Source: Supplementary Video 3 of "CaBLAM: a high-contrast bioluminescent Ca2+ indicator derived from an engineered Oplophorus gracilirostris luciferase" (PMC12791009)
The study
The authors engineer CaBLAM, a luciferase-based calcium indicator that emits light without excitation illumination, and test it in cultured cells, mouse cortex and zebrafish larvae.

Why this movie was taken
It is an example of in vivo recording. An NDNF-Cre mouse received a Cre-dependent CaBLAM virus in left somatosensory barrel cortex, targeting layer 1 NDNF interneurons. In these experiments the awake mouse is head-fixed on a running wheel in darkness, the luciferin fluorofurimazine is infused through a cannula at the window edge, and the whisker pad is deflected every 20-25 s (no stimulus mark is visible in the supplied frames). Imaging was at 10 Hz with an EMCCD camera. Single panel, false colour: dark purple is low light, yellow high; colour bar -20 to 50, units not given. A dark image and a heavily blurred copy of each frame were subtracted, so values can be negative; pixels were smoothed over time. Brighter signal reports higher calcium. Playback is 10x; the printed clock runs 0m:00s to 16m:32s, although the caption says about 10 min. Scale bar 40 µm.

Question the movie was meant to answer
What does the CaBLAM signal from NDNF neurons look like over minutes in an awake mouse, and how does it vary across the field and over time?

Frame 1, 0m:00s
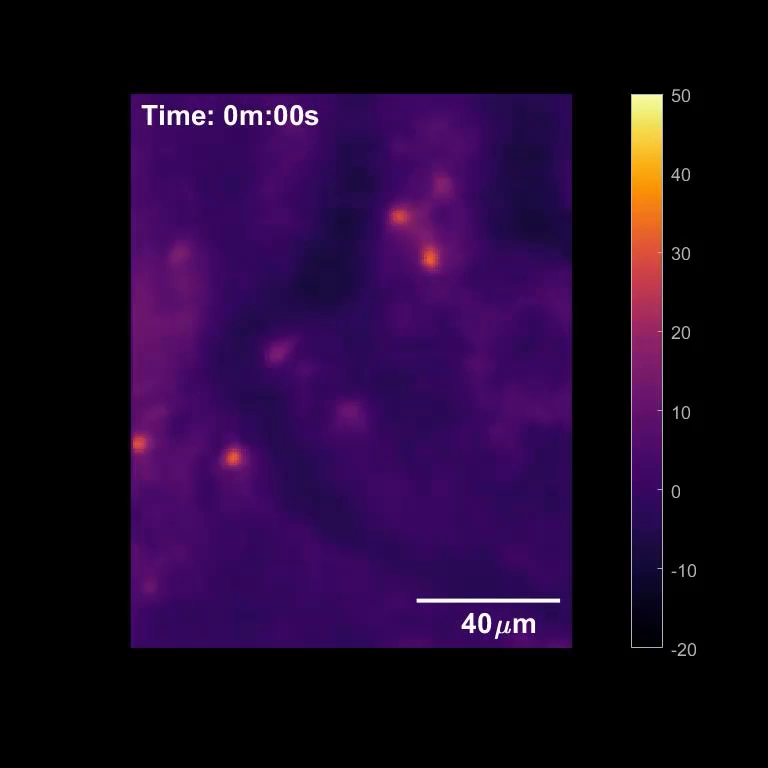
The system is a sparse population of NDNF interneurons in layer 1 of barrel cortex, the cortex's outermost layer. Other work shows that these GABAergic cells, many of them neurogliaform, release GABA diffusely onto the apical dendrites of pyramidal cells, and that long-range and neuromodulatory inputs tie their activity to arousal and sensory context. When they fire, calcium enters through voltage-gated channels, binds CaBLAM and raises its light output as the luciferase oxidises infused fluorofurimazine. The recording probes how this calcium varies between cells over minutes in an awake mouse receiving whisker deflections.

At the start, signal is concentrated in a few places: four compact foci reach roughly 30, while several others sit nearer 10-20 above a weak, uneven background. The foci are only about 5 µm across, so they could be the brightest parts of small somata or thick processes; the diffuse signal around them probably includes out-of-focus neurites and scattered light. The darker winding bands may be blood vessels, which lack the reporter and absorb light, though background subtraction can also deepen them. One frame cannot separate high calcium from stronger expression, better luciferin supply or shallower depth, so the bright foci are not yet evidence of active cells; changes over time will be more telling.

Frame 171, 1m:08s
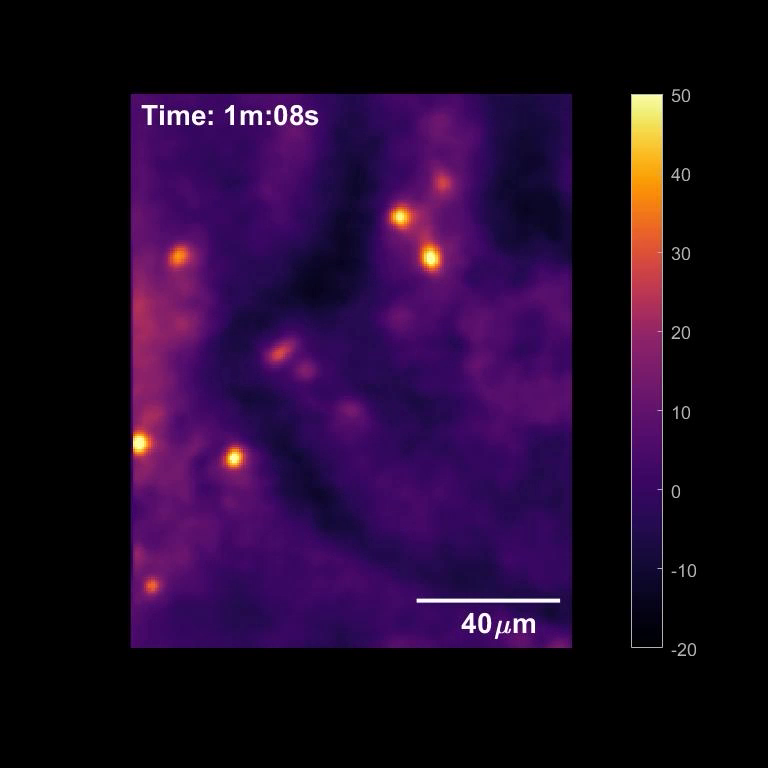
One NDNF cell or process fires what are probably two local calcium transients, before light output climbs across most of the population. The focus beside the lower dark band jumps from about 30 to the display ceiling at 4 s, is down near 23 by 8 s, reaches the ceiling again at 12 s and has fallen back by 16 s. The elongated focus and the upper foci brighten a little at 4 s, so some drive may be shared. Luciferin delivery should not switch one site on and off twice in 12 s, so bursts of firing and calcium entry fit better; no stimulus mark links them to a whisker deflection.

From about 18 s, most foci and the diffuse left-edge signal ramp up over tens of seconds, and several foci are near 50 by 1m:08s. This slow shared rise could reflect increasing fluorofurimazine delivery, a change in arousal, or both. On it rides a first brief shared event: at 44-48 s the upper foci and the left-edge sites flare together, then drop within 2 s, which is too fast for luciferin supply. The dark bands also deepen, as expected if overall light rises before blurred subtraction. The elongated focus peaks before 1m:08s and the faint central one hardly changes.

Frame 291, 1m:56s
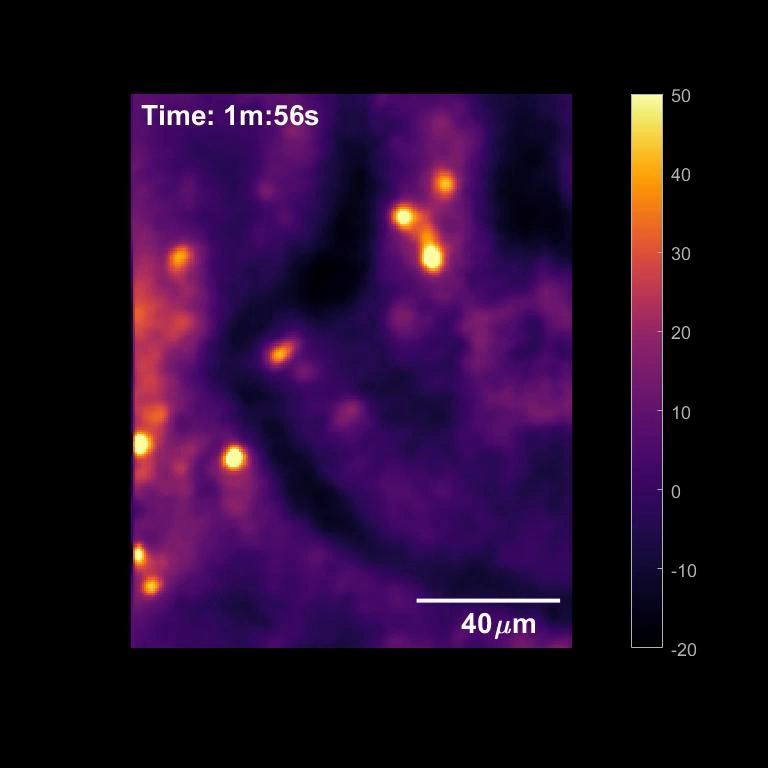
Calcium in the NDNF population now probably fluctuates both locally and in common. The shared signal creeps up and carries brief flares: the top focus, the lower left-edge sites and the left-edge signal brighten together at 1m:34s and 1m:50s and fall back within 2 s each time, before a larger and longer rise at 1m:56s. A steadily accumulating luciferin would not produce flares this short, so brief changes in arousal or movement are a reasonable guess, although blood-volume changes could also alter light output.

Individual sites still follow their own timing. The elongated focus surges at 1m:16s and 1m:30s, dims, and recovers by 1m:56s. The faint spot beside it jumps for a single moment at 1m:40s, from about 13 to 24, as the left-edge focus swells, yet it stays weak during the late rise. The dim site at the lower left edge flares to about 44 at 1m:34s and reaches 50 at 1m:56s; the rest of the tissue keeps its place to well under 1 µm, so calcium is a better explanation than movement. Signal also bridges two upper foci, possibly a connecting process, so separate foci need not be separate cells.

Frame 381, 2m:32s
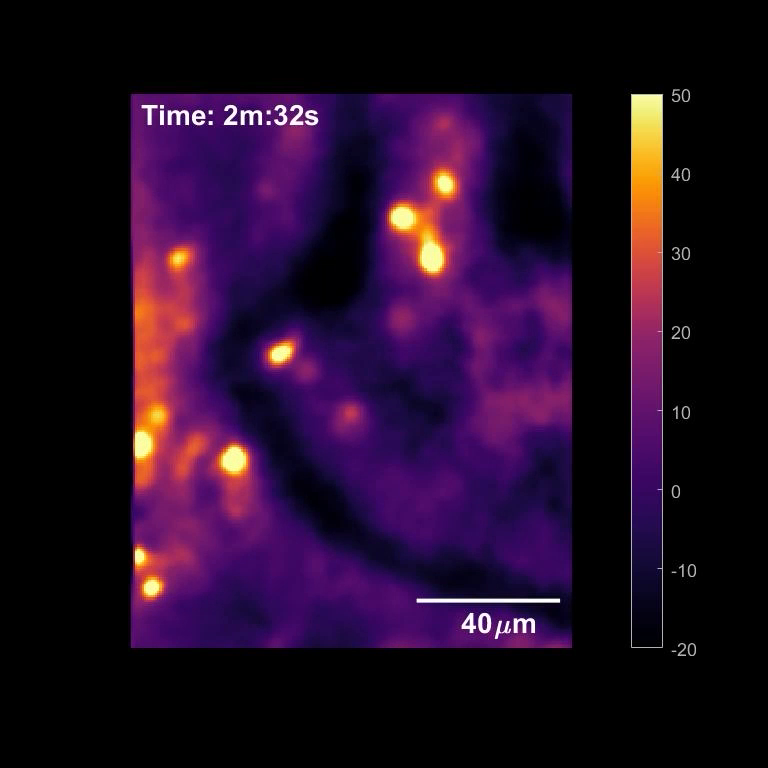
The NDNF population's shared signal falls back, then rises in steps above its 1m:56s level, so CaBLAM reports probable calcium fluctuations on a slowly climbing baseline. Most foci dim together by 2m:02s, recover only partly, dim again at 2m:14s, then brighten by 2m:18s-2m:20s. After a slight lull at 2m:30s the strongest rise comes within 2 s, at 2m:32s. Increasing fluorofurimazine could lift the baseline, while these reversals fit shifting arousal better, though changes in blood volume remain possible.

Local calcium still departs from the common course. The faint central site, nearly unchanged in the first minute, brightens by 2m:18s and peaks near 2m:26s while several neighbours are past their peaks, so it probably belongs to a cell that was quiet earlier. The elongated focus makes repeated surges of its own, to about 45 at 2m:10s and 2m:20s-2m:22s, dims towards 35 by 2m:28s, and then passes 50 with the shared rise at 2m:32s.

A curved streak and a short stalk now emerge beside the focus at the lower dark band, probably neurites carrying calcium-bound CaBLAM. The brightest foci look larger because they exceed the display ceiling, not because cells swell.

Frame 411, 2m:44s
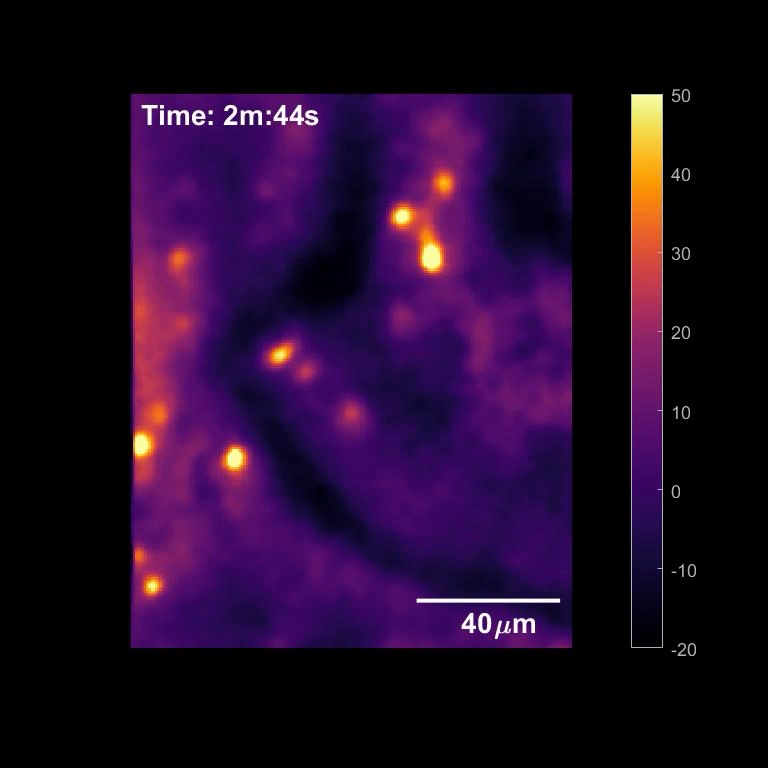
The NDNF population comes down from its 2m:32s peak, and its sites then separate in timing. Most foci and the diffuse left-edge signal dim within 2-4 s, while the neurite-like streak and stalk beside the lower dark band fade more gradually. This fits calcium being cleared after a shared bout of activity, although a blood-volume change could contribute.

The three upper foci argue for local calcium control. The left one drops to about 40 by 2m:38s and then recovers towards 50, while the top one stays bright until 2m:38s and then falls. The lowest remains above the display ceiling, hiding any change at its peak. Luciferin supply would hardly reverse so differently across about 20 µm, so these are probably separate cells or independently active compartments, despite the apparent bridge.

The elongated focus rebounds by 2m:42s and then eases, while its faint neighbour is still brightening at 2m:44s. The left-edge signal stays low, so this recovery is local rather than another population-wide rise.

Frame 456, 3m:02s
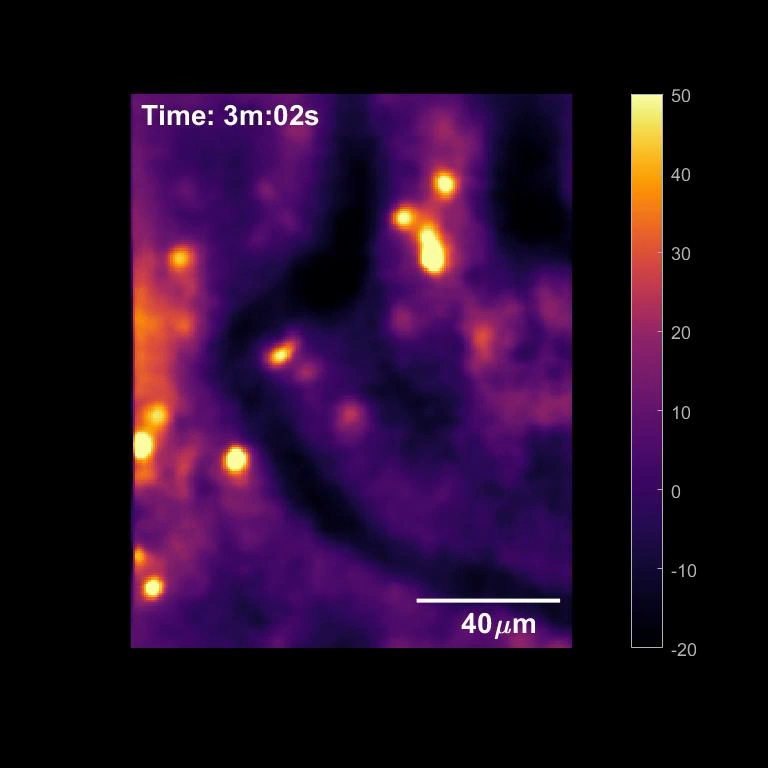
The NDNF population enters another shared rise, probably renewed firing and calcium entry on the still-climbing baseline. The left-edge signal and upper-left focus brighten by 2m:48s, ease by 2m:52s, then climb with several other sites to 3m:02s. The pause argues against steadily accumulating luciferin alone, though a change in blood volume remains possible.

The rise is selective. The elongated focus is dimmer at 2m:48s and 2m:56s, when the left edge is brighter, and recovers around 2m:52s, when the left edge eases; its faint neighbour fades early and stays low, and the central site barely changes. These cells or compartments probably receive different drive, although mutual inhibition cannot be inferred from this.

The bridge between the upper foci shows the clearest local gain, reaching about 50 at its lower end and merging with the lowest focus. Calcium may be rising in a proximal process or an adjacent small compartment, though spread from the saturated focus contributes. A diffuse patch to the right also brightens by 3m:00s, perhaps neurites or a deeper cell.

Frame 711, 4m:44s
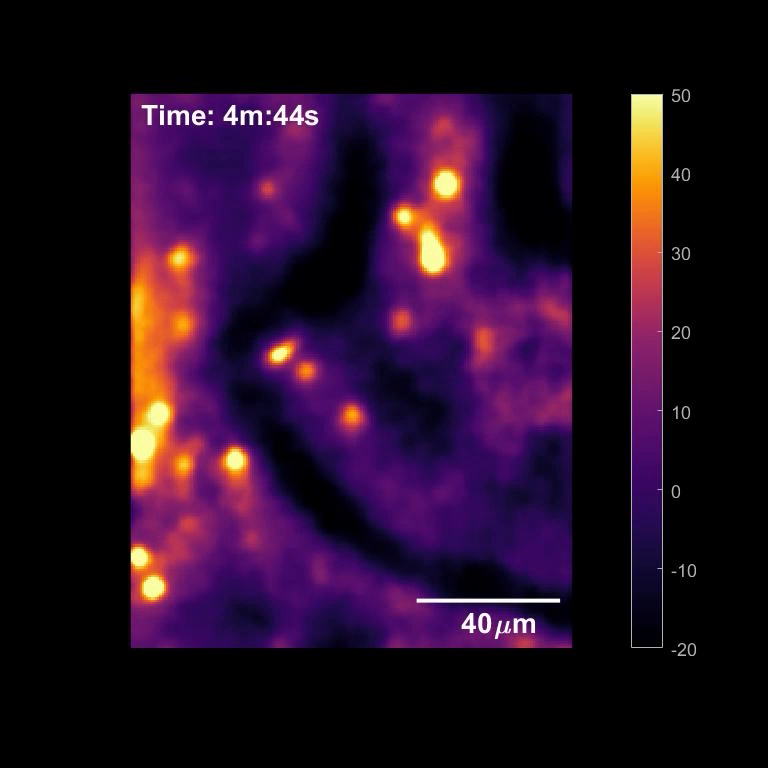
The NDNF population dims by 3m:20s, then goes through two shared bouts in quick succession before a slower climb. Left-edge signal and most foci build from 3m:26s, peak at 3m:32s and drop within 2 s; a second bout peaks about 14 s later, at 3m:44s-3m:46s, when the upper-left and elongated foci swell far above the ceiling and a site to the right brightens towards 40. The bouts favour different sites, so common drive, perhaps arousal, probably engages each cell or compartment to a different degree. The elongated focus has dropped back by 3m:54s.

Previously weak sites are then recruited. The central site climbs from about 26 to 40 by 4m:44s, and a weak site below the upper foci also strengthens. The faint neighbour of the elongated focus gains more unevenly, reaching about 37 at 4m:30s, slipping, and returning there at 4m:44s. Luciferin supply alone is unlikely to make sites under 10 µm apart differ this much, although the gaining sites also become more compact, so slow depth drift could contribute.

From 4m:38s the left edge and its foci rise to their brightest so far, while the focus beside the lower dark band shrinks slightly, suggesting its calcium is falling. The deepening dark bands fit background subtraction better than vessel dilation, because the lower band stays about 12 µm wide.

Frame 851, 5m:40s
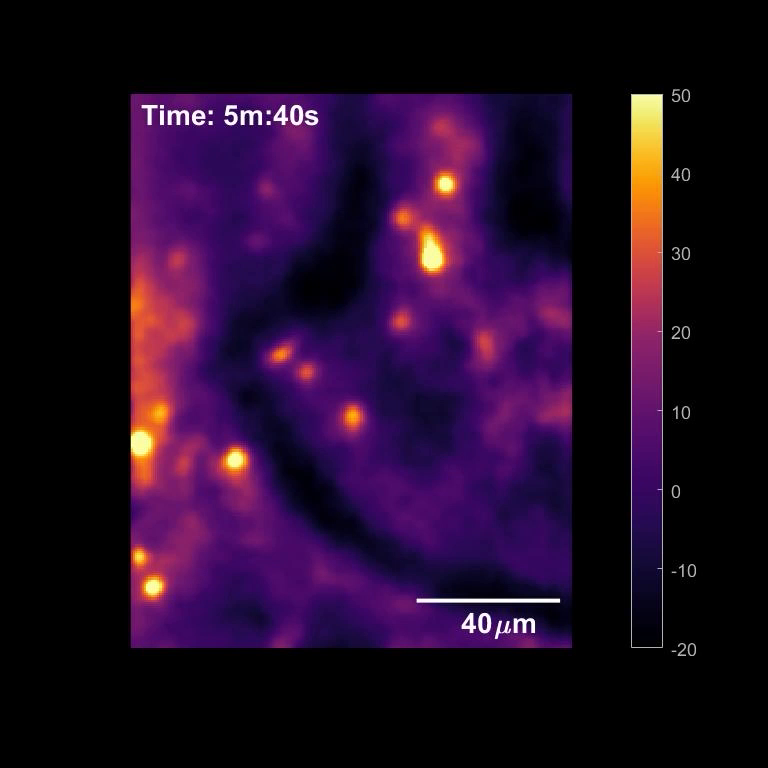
The NDNF population goes through its strongest shared bout so far and then quiets broadly. Most foci and the left-edge signal dip at 4m:54s and hover to about 5m:04s, then jump within 4 s; the signal peaks at 5m:08s-5m:10s and again at 5m:18s and stays high to about 5m:24s, before falling steeply to 5m:40s. Onset within seconds and about 20 s of sustained activity fit common drive, perhaps arousal or running, better than luciferin delivery, though blood volume could contribute.

Recruitment passes between sites. The right-hand site reaches nearly 50 at 5m:08s, when a patch about 20 µm below it rises from near 15 to 35. Ten seconds later these have faded or are fading, while the right-edge site, two foci at the upper left edge and the curved streak with its small site peak, the last three near or above 50. Cells or processes therefore probably join and leave within the bout.

The elongated focus is already large at 5m:02s and drops to about 35 by the end. Its faint neighbour spikes to about 47 at 4m:46s, then loses most of that gain within 6 s. The central site brightens to just above 40 as others dim at the end, so falling luciferin alone cannot explain the decline. The focus beside the lower dark band enlarges at 4m:54s-5m:02s and at 5m:30s, when most others are weaker; separate inputs could explain this, as could small depth shifts.

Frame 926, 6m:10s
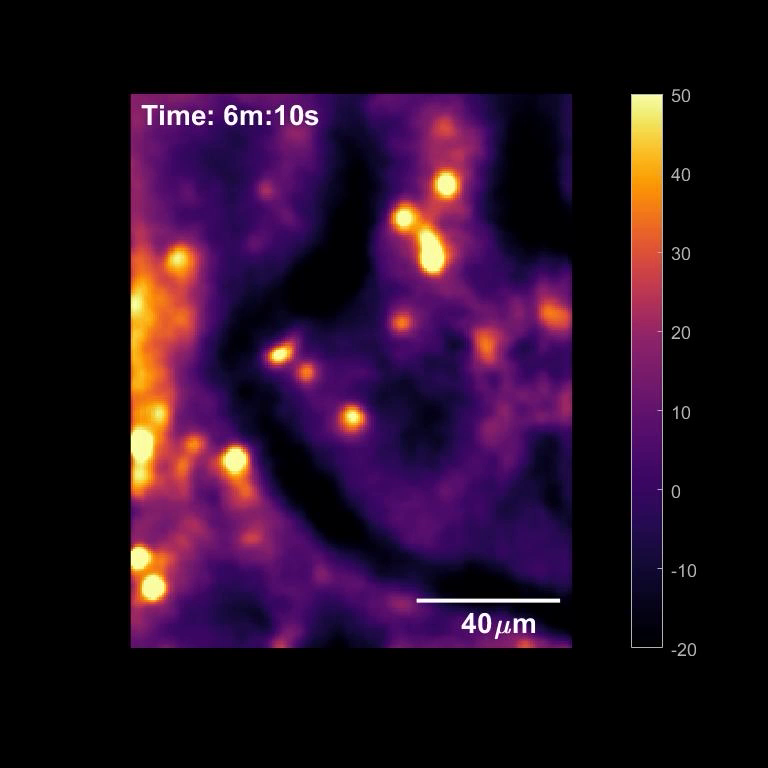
The NDNF population recovers from its quiet spell in two steps, a modest partial rise followed by an abrupt shared bout. The left-edge signal and several foci gain a little by 5m:50s and slip back by 5m:56s. They stay subdued until 6m:04s, then jump within about 6 s. The upper-left focus goes from about 30 to 50, and the site at the top of the left-edge cluster nearly matches it. The curved streak and stalk beside the lower dark band brighten too, so calcium probably rises in neurites as well as in the compact foci. Such a fast onset suggests renewed common drive, perhaps arousal, although movement or blood-volume changes could contribute.

Cells between the dark bands follow another course. The elongated focus recovers early and peaks at 6m:00s, the central site climbs to nearly 50 and holds, and the faint neighbour peaks at 6m:04s, then fades during the shared jump. Uniform luciferin delivery cannot explain these opposite changes, so local differences in input or inhibition are likely.

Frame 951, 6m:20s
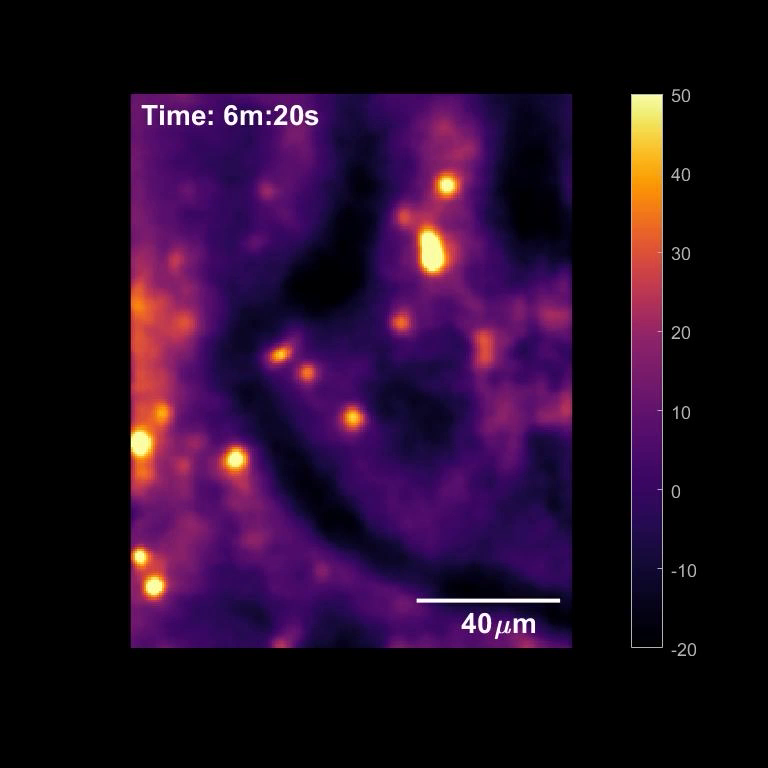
The NDNF population's bout proves to be double: shared signal dips at 6m:12s, surges again within 2 s and stays high to 6m:16s, then collapses by 6m:20s. The second surge includes cells the first hardly touched. The right-hand site jumps from about 34 to 50 at 6m:14s and is back near 31 by 6m:20s, and the diffuse patch about 20 µm below it peaks just afterwards, at 6m:16s, as it did late in an earlier bout. They may be parts of one cell or separate cells with related input. So brief a rise, with a different set of sites only 4 s after the first, points to repeated common drive reaching different cells, not to luciferin delivery.

Calcium elsewhere probably declines at different rates. The upper-left focus, strong at 6m:10s-6m:14s, falls to about 30 by 6m:20s, while the adjoining lower focus and its bridge swell to 6m:16s and remain above the display ceiling. Left-edge signal and the small site by the curved streak also peak again at 6m:14s-6m:16s and then fade within 4 s, as expected if common drive drops and calcium is cleared.

The elongated focus stays above the ceiling to 6m:16s and then fades; its faint neighbour, reduced since 6m:10s, recovers only slightly.

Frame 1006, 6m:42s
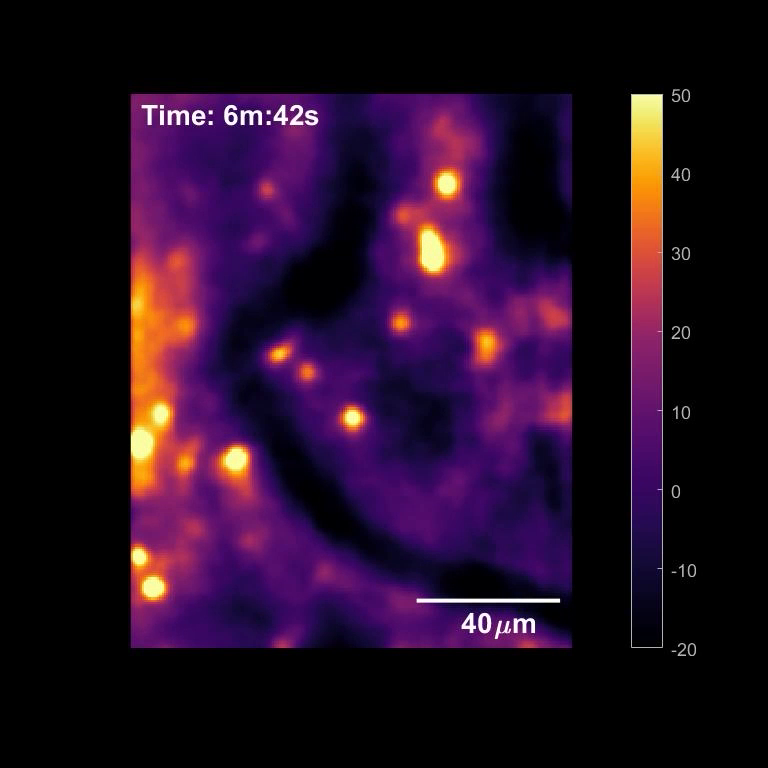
The NDNF population is drawn into another shared bout, but with a different mix of participants from the one at 6m:10s. Left-edge signal, the focus beside the lower dark band and the central site all brighten by 6m:24s, ease slightly at 6m:28s, then stay high or climb again. The upper-left focus, which jumped to 50 last time, remains near 30. Common drive, perhaps arousal, therefore probably engages each cell or compartment to a different degree from bout to bout.

Local calcium transients probably ride on this rise. The elongated focus surges to about 50 at 6m:34s and is fading by 6m:38s, when the small focus just above the saturated left-edge one jumps past 50 and stays there. Its faint neighbour instead peaks at 6m:24s. By 6m:42s, the curved streak and stalk brighten again and the right-hand site recovers to about 40, without repeating its sharp burst. Such staggered timing fits separate inputs better than luciferin supply, though small depth shifts could contribute.

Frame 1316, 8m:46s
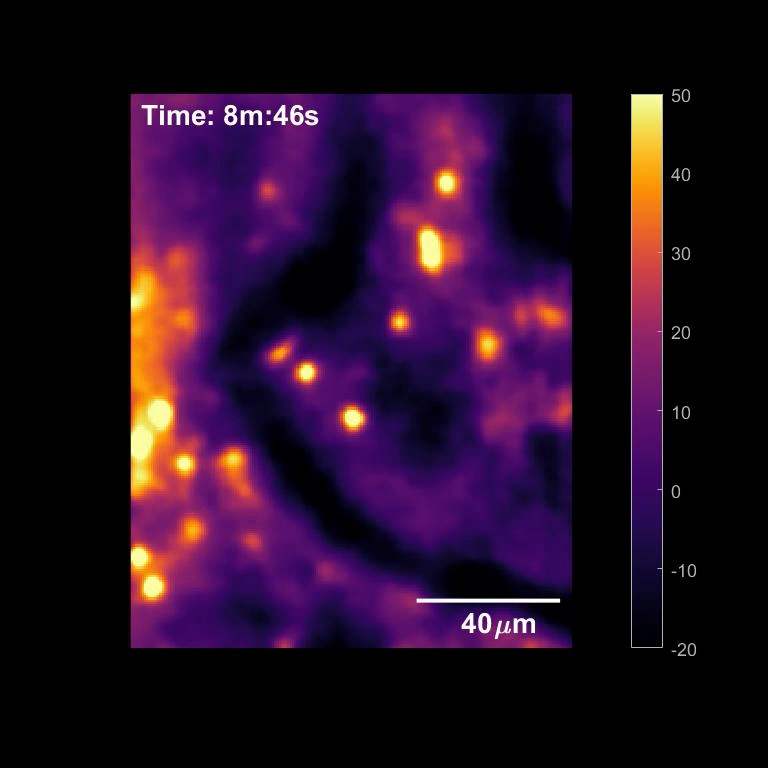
The NDNF population shifts over two minutes towards a different set of bright sites, with brief common calcium bouts on top. The right-hand site reaches 50 first, at 7m:18s; left-edge signal and many foci then brighten together at 7m:22s-7m:24s and have eased by 7m:28s. Another shared rise arrives within 2 s at 7m:44s, and further ones reach 8m:28s and 8m:46s. These short bouts fit fluctuating common drive.

The slower change is more selective. The elongated focus's neighbour leaps from below 40 at 6m:58s to the ceiling at 7m:06s, drops back to about 40, returns by 7m:24s and then mostly stays in the upper 40s. The small site between the left edge and the lower dark band exceeds 50 at 7m:22s-7m:26s, falls back near 37, and is strong again by 8m:04s. The focus beside that band, about 14 µm from this small site, instead slides from above the ceiling to the mid-40s. Uniform luciferin supply cannot explain this exchange. Long-lasting changes in drive or inhibition could, but so could slow depth drift, because the gaining sites also sharpen and the curved streak persists as its neighbouring focus fades.

At 8m:04s the elongated focus and its neighbour are both bright, so there is no fixed opposition between them.

